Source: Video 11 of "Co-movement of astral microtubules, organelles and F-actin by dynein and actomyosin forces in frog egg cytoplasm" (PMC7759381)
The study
The authors use undiluted cytoplasm extracted from Xenopus laevis eggs, put into interphase and sealed between two passivated coverslips about 20 µm apart. Microtubule asters assemble around artificial microtubule organizing centers (MTOCs), which are 2.8 µm beads coated with an activating anti-Aurora kinase A antibody. They film how microtubules, organelles and F-actin behave. There are no intact cells in the film.

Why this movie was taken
It is part of a set on organelle behavior around single, isolated asters. Here F-actin was fragmented with Cytochalasin D. Three panels show the same field: left, microtubules (cyan, tubulin-Alexa Fluor 647); middle, endoplasmic reticulum (red, DiD); right, mitochondria (yellow, TMRE). The MTOC is at lower left. The printed clock runs from 3.0 to 16.3 min over 167 frames, so about 5 s apart; time is counted from warming the sample, when aster growth starts. Scale bar 50 µm.

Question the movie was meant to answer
With F-actin fragmented, do the ER and mitochondria move relative to the aster, and if so where, when and in which direction?

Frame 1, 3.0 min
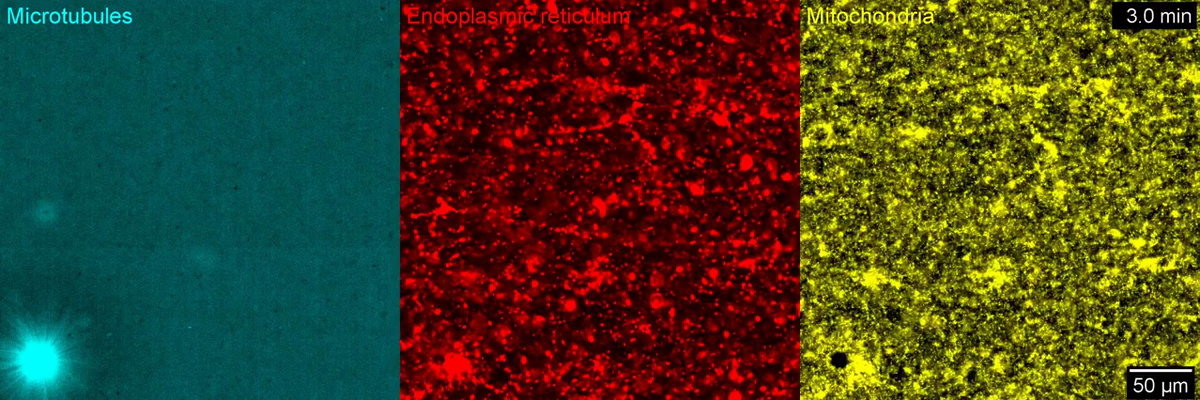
This is frog egg cytoplasm without cells: an interphase extract that keeps its organelles, tubulin and motors. The antibody-coated bead recruits and activates Aurora kinase A and so nucleates microtubules, with minus ends mostly near the centre and plus ends growing outward. In eggs, asters of this kind organize the cytoplasm. Dynein can haul ER and mitochondria toward the centre, kinesins can push them outward, and F-actin can bind the organelles into one gel that moves together or resists motion. Cytochalasin D has fragmented that gel, so the test is whether organelles move once the aster reaches them, and which way.

At 3 min the aster is young. Its saturated core is fringed by rays reaching only about 30–40 µm, and the dimmer tubulin around it probably reflects local depletion of soluble subunits. Beyond it, ER and mitochondria are spread through the cytoplasm in irregular clumps, with no large-scale radial order. Close to the MTOC, a dense ER patch and a mitochondria-rich patch already lie beside the centre. They could be early dynein-driven gathering or chance clumps, and one frame cannot decide. Mitochondria are absent from a spot about 10 µm wide at the centre itself, probably excluded by the bead, perhaps clustered, and its dense microtubules.

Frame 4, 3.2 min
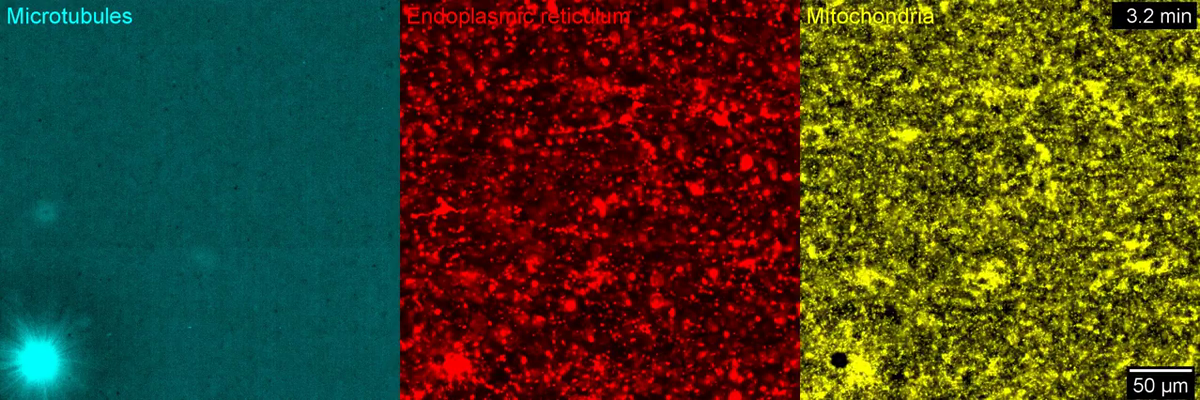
Mitochondria are already moving, but not in an aster-directed way. Over about 15 s, mitochondrial clumps shift sideways in the same direction by 6–7 µm (close to 30 µm/min), including clumps more than 200 µm from the MTOC, far beyond any visible microtubule. A clump lying above the MTOC slides across rather than descending toward it, so this looks like shared drift, probably slow flow in the newly sealed chamber, rather than dynein or kinesin transport.

The ER and tubulin images are still those taken at 3.0 min, so they cannot yet show whether the ER rides the same flow or whether the rays have grown.

Mitochondria within about 70 µm of the MTOC shift only 1–2 µm. The young aster may be holding the cytoplasm around it, or the bead may sit in slow fluid near a coverslip. The mitochondrial patch beside the centre holds position and is at most slightly fuller, so active gathering there remains unproven.

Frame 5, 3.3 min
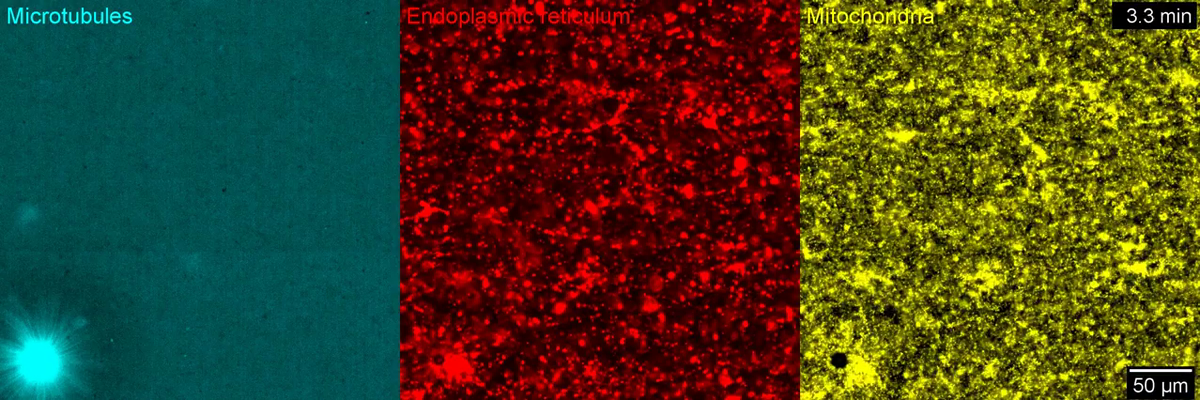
The cytoplasm is flowing as a whole, and the ER is carried with the mitochondria. ER clumps across the field keep their arrangement but have shifted by about 9 µm toward the MTOC's side of the chamber since 3.0 min, the time of the previous ER image. Mitochondria covered the same distance in the same direction over that period, so both ride one flow at close to 30 µm/min. The movement is just as large more than 150 µm beyond the visible rays, which rules out hauling by this aster. Two faint tubulin-rich patches, possibly out-of-focus microtubule assemblies, move the same way, and the one above the MTOC slides sideways rather than approaching it.

Because the two organelles drift together, this flow does not test whether F-actin loss has uncoupled them.

The aster and its neighbouring patches hold position: within about 70 µm of the MTOC, organelles shift only 1–2 µm. They may be tethered to the microtubules, or the bead may lie in slow fluid. The ER patch beside the MTOC is slightly larger, which could be early gathering, but no membrane can be followed inward.

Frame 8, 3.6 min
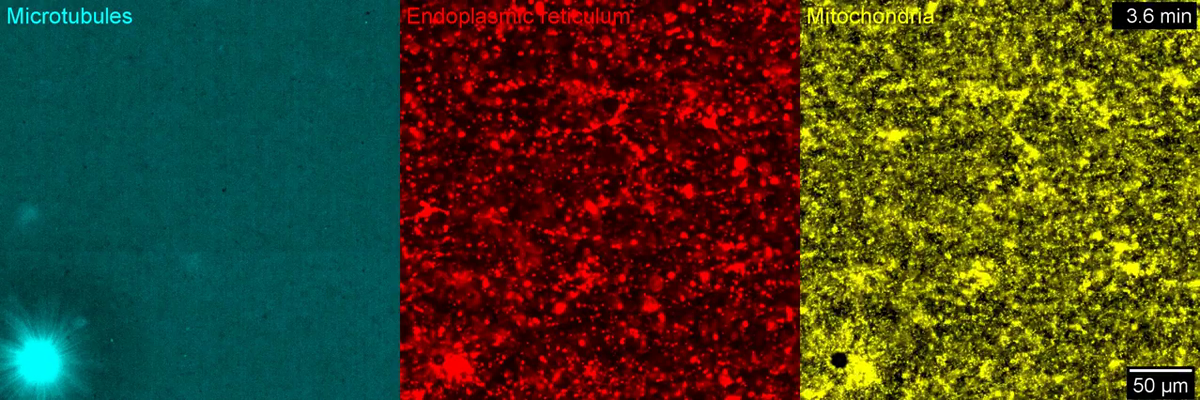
Mitochondria keep drifting as a population toward the MTOC's side of the chamber, still without converging on the aster. Distant clumps slide sideways by 6–7 µm over about 15 s, in small steps and at nearly the same speed as before, while those within about 70 µm of the MTOC move only 1–2 µm. Motion so far beyond the rays again favours bulk flow over motor transport, and the lag close in suggests that the aster or the bead slows the cytoplasm around it.

The ER and tubulin images have not been renewed since 3.3 min, so their stillness carries no information about uncoupling or aster growth. A bent strand seen in both ER and mitochondria above the aster suggests that some of the two organelles are clumped together.

The mitochondria-free centre stays fixed and the neighbouring mitochondrial patch does not enlarge, so dynein-driven gathering is still undemonstrated.

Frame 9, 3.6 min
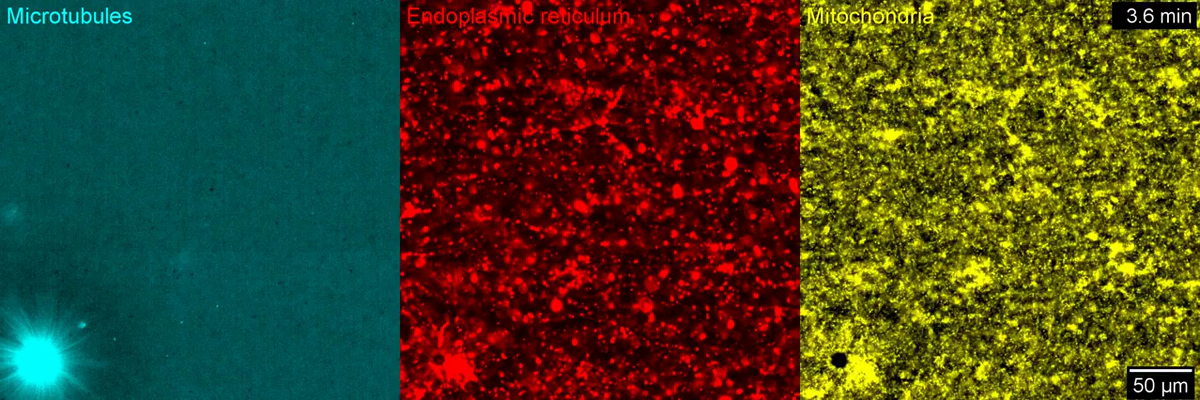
The ER around the MTOC is starting to take on the aster's geometry: the compact patch beside the centre now has spiky strands fanning outward, some on the side that had little ER before. This is the first sign here that membrane engages the microtubules, probably through dynein or passive alignment along them. Slightly sharper focus could contribute, and no ER can yet be followed moving inward.

Elsewhere the ER has shifted about 10 µm toward the MTOC's side of the chamber, keeping its pattern; the forked strand far above the aster slides sideways rather than toward it. This is the first new ER image in about 19 s, so it records flow at about 30 µm/min rather than a sudden burst. Mitochondria moved the same distance over the same 19 s, 3–4 µm of it in the latest 5 s. Both organelles therefore ride the same flow, with no sign of slip between them.

The aster does not visibly lengthen, though its rays are slightly brighter, and its mitochondrial patch is at most marginally fuller.

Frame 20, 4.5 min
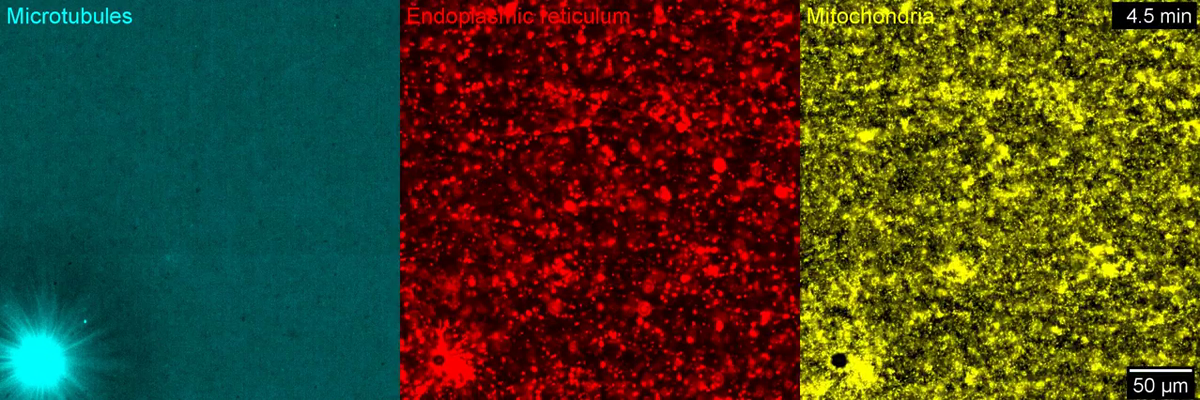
The ER next to the MTOC is now organized more clearly by the aster. The loose, lopsided strands at 3.6 min have become a denser cluster with short spikes on several sides, and its brightest area has grown by roughly 40%, strengthening the earlier sign that membrane engages the microtubules. The mitochondrial patch is growing too, by about a quarter. Dynein hauling organelles inward is the likely cause, but no strand can be followed to the centre. Both patches lie mainly on the side the flow arrives from, so the aster may also be trapping drifting organelles.

Beyond the aster, flow still dominates but has slowed to about 20 µm/min. Distant mitochondrial clumps slide roughly 13–18 µm sideways in 54 s. ER clumps move about 12 µm, but the ER image shown was taken some 15 s earlier, so the two organelles still drift at the same speed.

The microtubules seem to reach slightly farther, and the surrounding tubulin-poor zone has widened, consistent with growth consuming soluble tubulin.

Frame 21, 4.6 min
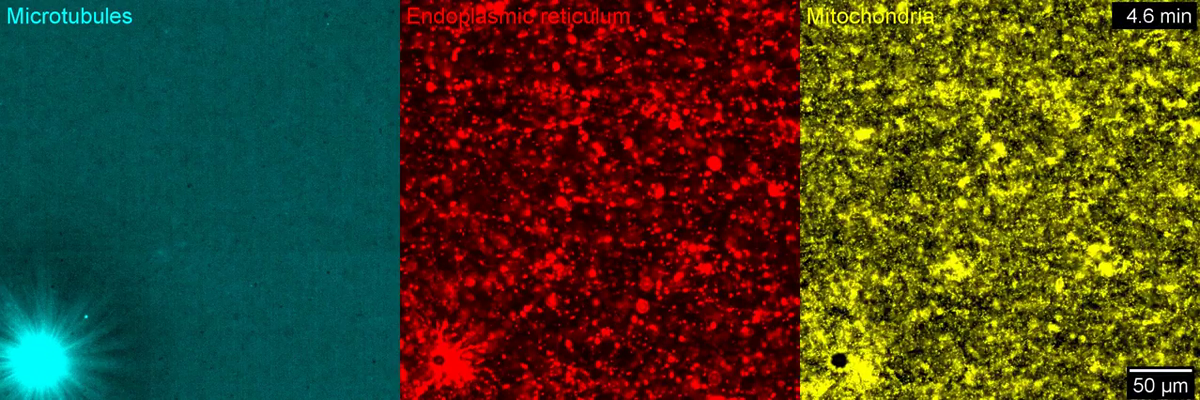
The ER beside the MTOC is becoming more strongly radial. Its spikes are longer and sharper than at 4.5 min and splay from a denser, larger cluster around the bead, matching the aster's rays. This strengthens the case that membrane binds and spreads along microtubules, probably through dynein or other ER-microtubule links. No strand can be followed inward, so gathering is still inferred. The mitochondrial patch looks slightly fuller and more streaked.

Away from the aster, ER clumps keep their arrangement and shift about 7 µm toward the MTOC's side of the chamber, slightly up and past the aster rather than converging on it. A faint tubulin patch moves with them, as expected for bulk flow. The ER step covers about 19 s and mitochondria move 2–3 µm in the latest 5 s, so both are carried at 20–30 µm/min in the same direction. Within about 70 µm of the MTOC organelles hardly shift, so the aster's surroundings remain sheltered from the flow.

The rays gain at most a few micrometres.

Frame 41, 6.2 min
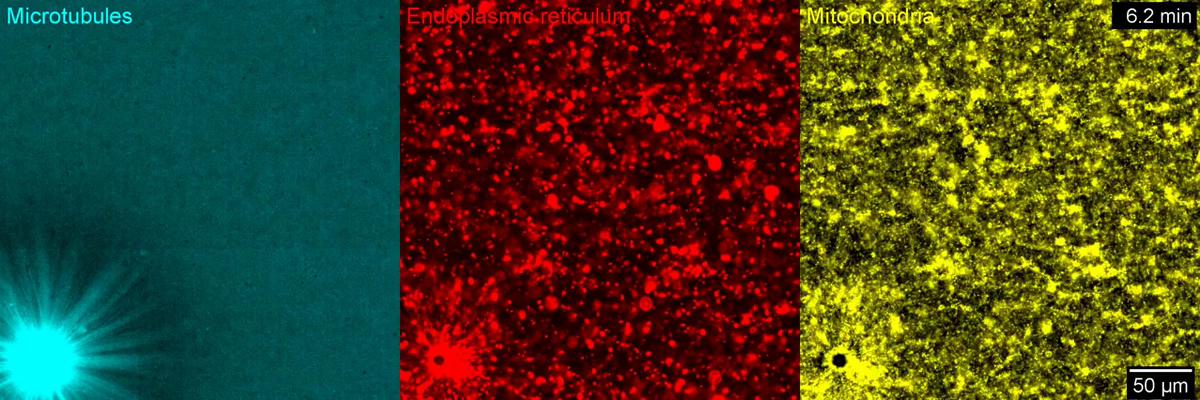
The aster has grown clearly and is now pulling nearby organelles inward. Its rays extended from roughly 65 to 100 µm in 1.6 min, about 20 µm/min, and the tubulin-poor zone spread ahead of them. Growing plus ends and new microtubules are probably drawing down soluble tubulin.

ER and mitochondria about 60–85 µm from the MTOC moved some 7–9 µm toward it, while those just outside, at 95–120 µm, gained only about 1 µm. The contrast was already present near 5.1 min, when the background flow almost stopped yet mitochondria near 70 µm still moved inward at about 8 µm/min. Drift cannot explain that; minus-end-directed pulling, probably by dynein, can. Both organelles have thinned near 80 µm, as expected if they left that zone for the centre. The lopsided mitochondrial patch has become a broader enriched zone with faint radial streaks, and the ER cluster is denser. A tubulin-rich speck about 50 µm out stayed put until about 5.4 min, then blurred and shifted some 10 µm, mainly inward.

Beyond the rays, flow is weak and unsteady: ER and mitochondria slid sideways together by only about 10 µm.

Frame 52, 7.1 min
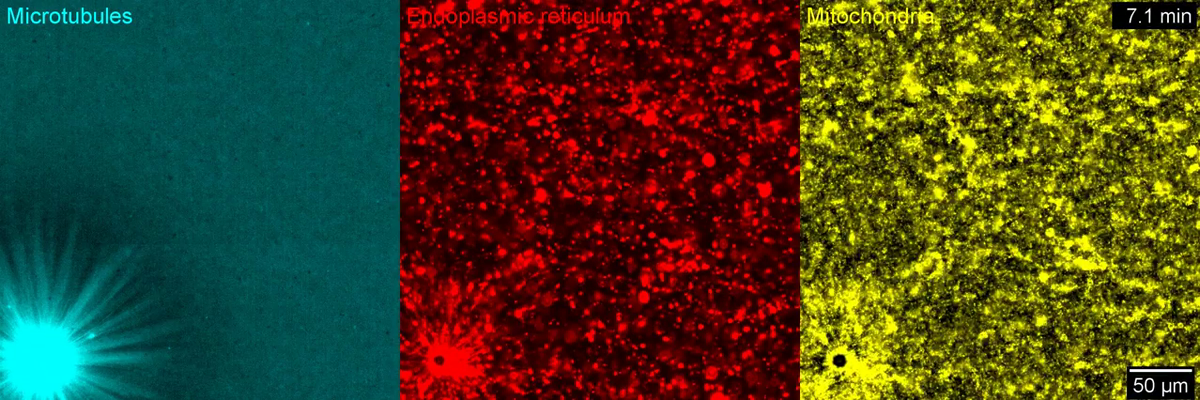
The aster is still pulling in both organelles, and their radial order is spreading outward along its microtubules. The rays lengthened by roughly 10–15 µm, keeping about 20 µm/min, and the tubulin-poor zone moved out with them. About 75–105 µm from the MTOC, ER and mitochondria moved some 5 µm inward, while clumps near 120–130 µm were carried slightly outward, so the pull ends close to the ray tips. ER strands now fan some 50–60 µm around the dense central cluster. The mitochondrial halo is fuller and more streaked, including on the side facing away from the incoming flow, which drift-trapping alone explains poorly. Dynein pulling is the likely cause. The bright tubulin speck stayed about 45 µm out, so its earlier shift is weak evidence for sustained hauling.

Farther away, flow still dominates: ER and mitochondria slide together by roughly 10 µm, sideways and slightly upward, away from the MTOC's level. One mitochondrial clump near the ray tips, about 110 µm from the MTOC, curled into an arc as it drifted. Contact with microtubules or local shear could explain this.

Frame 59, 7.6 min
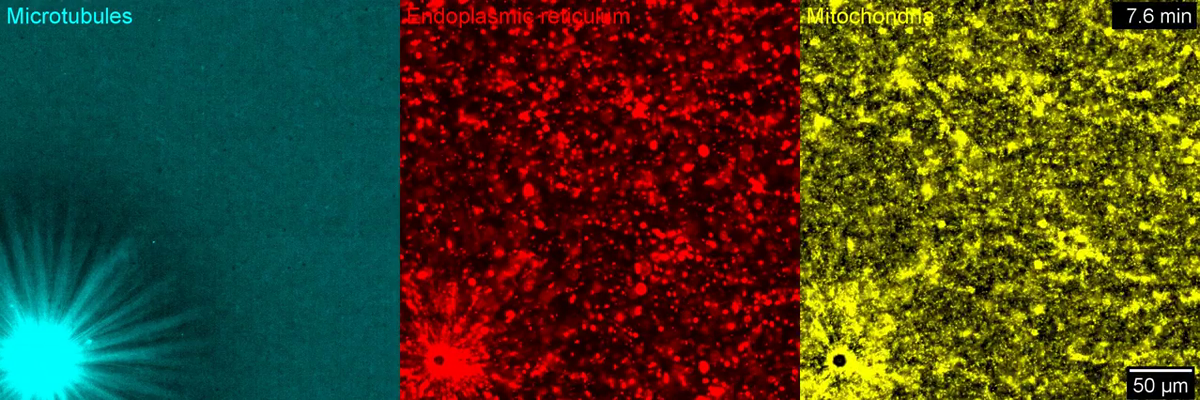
The aster's microtubules are growing further into undisturbed cytoplasm, and its pull follows them. The rays advanced roughly 10–15 µm, with the tubulin-poor zone ahead of them. Mitochondria and ER about 90–115 µm from the MTOC moved some 2–4 µm inward, while organelles beyond 140 µm moved slightly outward, so the inward zone again ends near the ray tips.

Both organelles remain radially ordered around the MTOC. ER strands reach slightly farther and the mitochondrial halo is a little fuller. About 110 µm out, where ray tips have arrived, the curled mitochondrial clump and an ER patch at the same site lose their compact outlines. Microtubules or motors may be pulling them apart, although shear or a shift out of focus could do the same.

Beyond the rays, ER and mitochondria drift together by about 8 µm, sideways and away from the MTOC's level, so flow rather than aster-directed transport still dominates. The ER pattern changes only when its image is renewed, about every 19 s, so its jumps are not stop-and-go motion.

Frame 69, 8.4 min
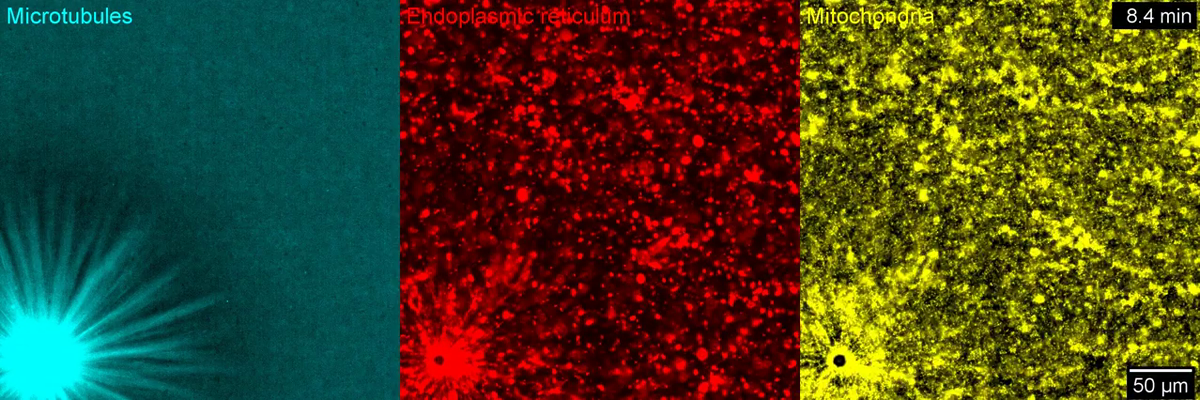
The aster's edge is now pulling organelles inward as well as reshaping them. Its rays lengthened by roughly 15 µm in 0.8 min (about 20 µm/min). Around 8.0–8.3 min, when the background flow weakens, ER about 120–150 µm from the MTOC moves inward at 7–8 µm/min and mitochondria at 110–130 µm at about 5, while organelles beyond 160 µm still move slightly outward. This sharp boundary at the ray tips fits capture by microtubules, probably through dynein. Both organelles have thinned in a band near 140 µm, where inner material has left and outer material has not yet followed.

Around 100 µm out, the ER patch that lost its outline at 7.6 min has been combed into parallel strands pointing at the centre, with a matching mitochondrial streak. This makes a focus shift less likely; microtubule binding, with motors probably stretching the membrane, fits better. Nearer the MTOC, the mitochondrial halo is more radially streaked, and both central accumulations are larger.

One large ER clump about 150 µm out shifted about 5 µm, its last step toward the MTOC. Clumps farther away moved about 8–10 µm, sideways and away from the MTOC's level.

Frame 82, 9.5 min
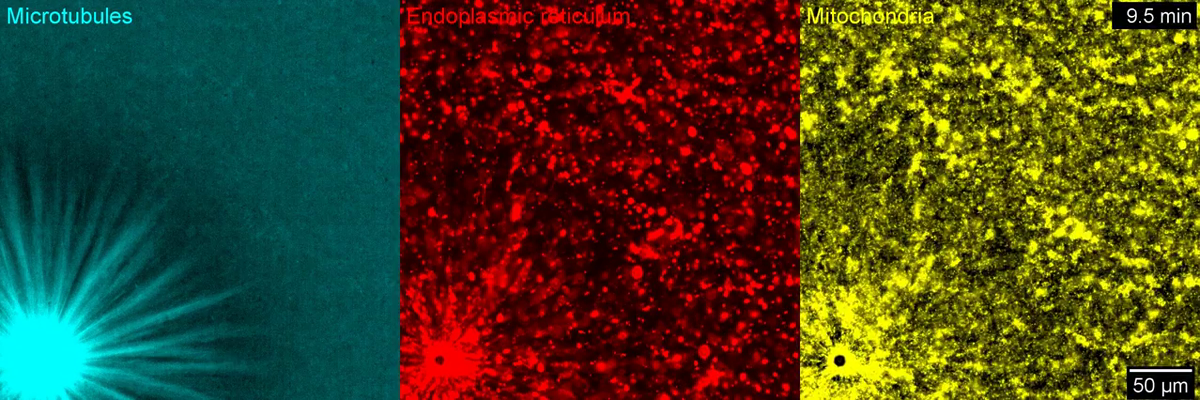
The aster now pulls whole organelle clumps inward at its edge. An ER clump and the mitochondrial clump overlapping it, about 150 µm from the MTOC where ray tips have just arrived, both move roughly 10–13 µm toward the centre and stretch along the rays. The mitochondria advance gradually, at about 10 µm/min. Other ER at 140–160 µm makes a similar move, while organelles beyond about 180 µm slide sideways or slightly away. Flow explains this poorly; minus-end-directed pulling, probably by dynein on many microtubules against drag, fits best. Farther inside, at 60–120 µm, organelles creep inward at only about 2–4 µm/min, so the fast step is confined to the advancing edge. The thinned band in both organelles has moved out with it, to about 155 µm.

The rays lengthened by about 20–25 µm in 1.1 min, so plus ends still advance outward while organelles behind them move inward. The combed ER about 100 µm out has loosened into thinner strands, and both central accumulations grow by roughly 15%.

The ER patch near 200 µm lost its streaks and reshaped into an arc, which makes shear or a depth change likelier there than microtubule engagement.

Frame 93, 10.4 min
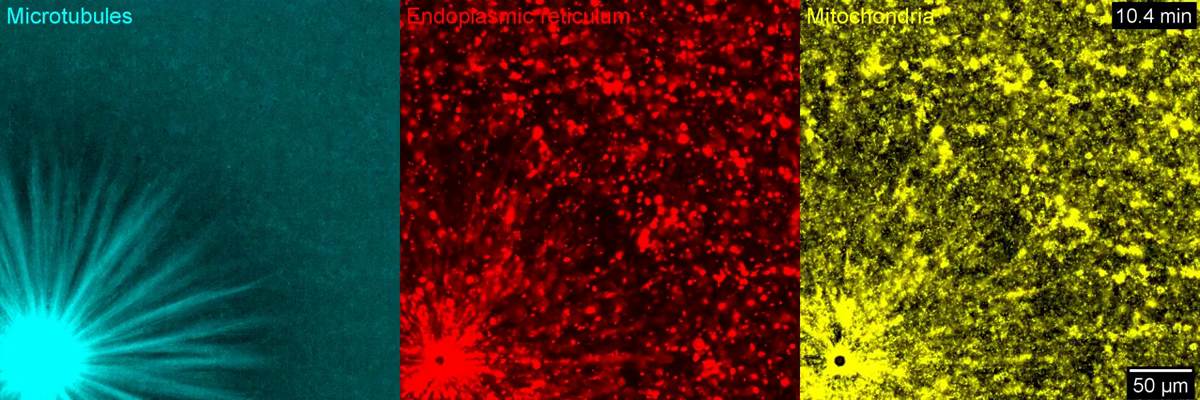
The aster is now gathering organelles over much of its radius. About 165–170 µm from the MTOC, a mitochondrial strand moves inward gradually by roughly 25 µm in 0.9 min (over 25 µm/min), faster than the 10 µm/min I estimated at 9.5 min. It closes on a mitochondrial patch ahead of it that barely moves, so organelles are not travelling as one rigid gel. This fits dynein pulling with locally different motor numbers, drag or depth, where fragmented F-actin no longer holds them together.

Nearer the MTOC, ER forms longer, finer radial strands and its central cluster is clearly larger and denser; the mitochondrial halo is fuller. Delivery from farther out probably feeds both. Microtubules meanwhile grow outward by about 20–25 µm.

Near 195 µm, close to or just beyond visible ray tips, a mitochondrial clump curls into a loop, then compacts and shifts several micrometres inward, perhaps newly engaged by sparse microtubules. Clumps farther out still slide sideways and slightly away, as in bulk flow.

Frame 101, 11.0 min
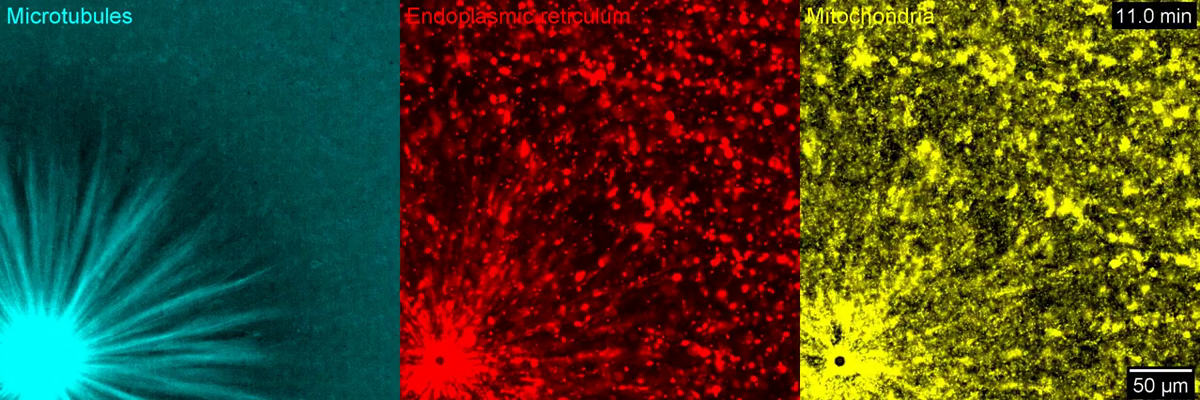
The aster's pull now clearly reaches about 200 µm. The mitochondrial clump that compacted there last time moves inward by roughly 12–14 µm in 0.6 min (about 20 µm/min), supporting my guess that it had been newly engaged. An overlapping ER clump makes nearly the same move, so the two are probably still stuck together. The mitochondria briefly hook into an arc before compacting, as might happen if motors pull unevenly. The path also slants sideways, so flow still contributes.

Only about 20 µm farther out, a forked mitochondrial clump slides sideways by about 11 µm and slightly away from the MTOC, as do more distant ones. This sharp change over a short distance suggests engagement with microtubules, probably through dynein, rather than a general inward current.

Behind the edge, ER is drawn into longer radial strands, out to roughly 130–150 µm, but creeps inward at only about 3–6 µm/min. Capture therefore gives a burst of motion that then slows, perhaps because drag or crowding rises inside the aster. Both central accumulations still grow, by roughly 10–15%. The rays keep lengthening at about 20 µm/min.

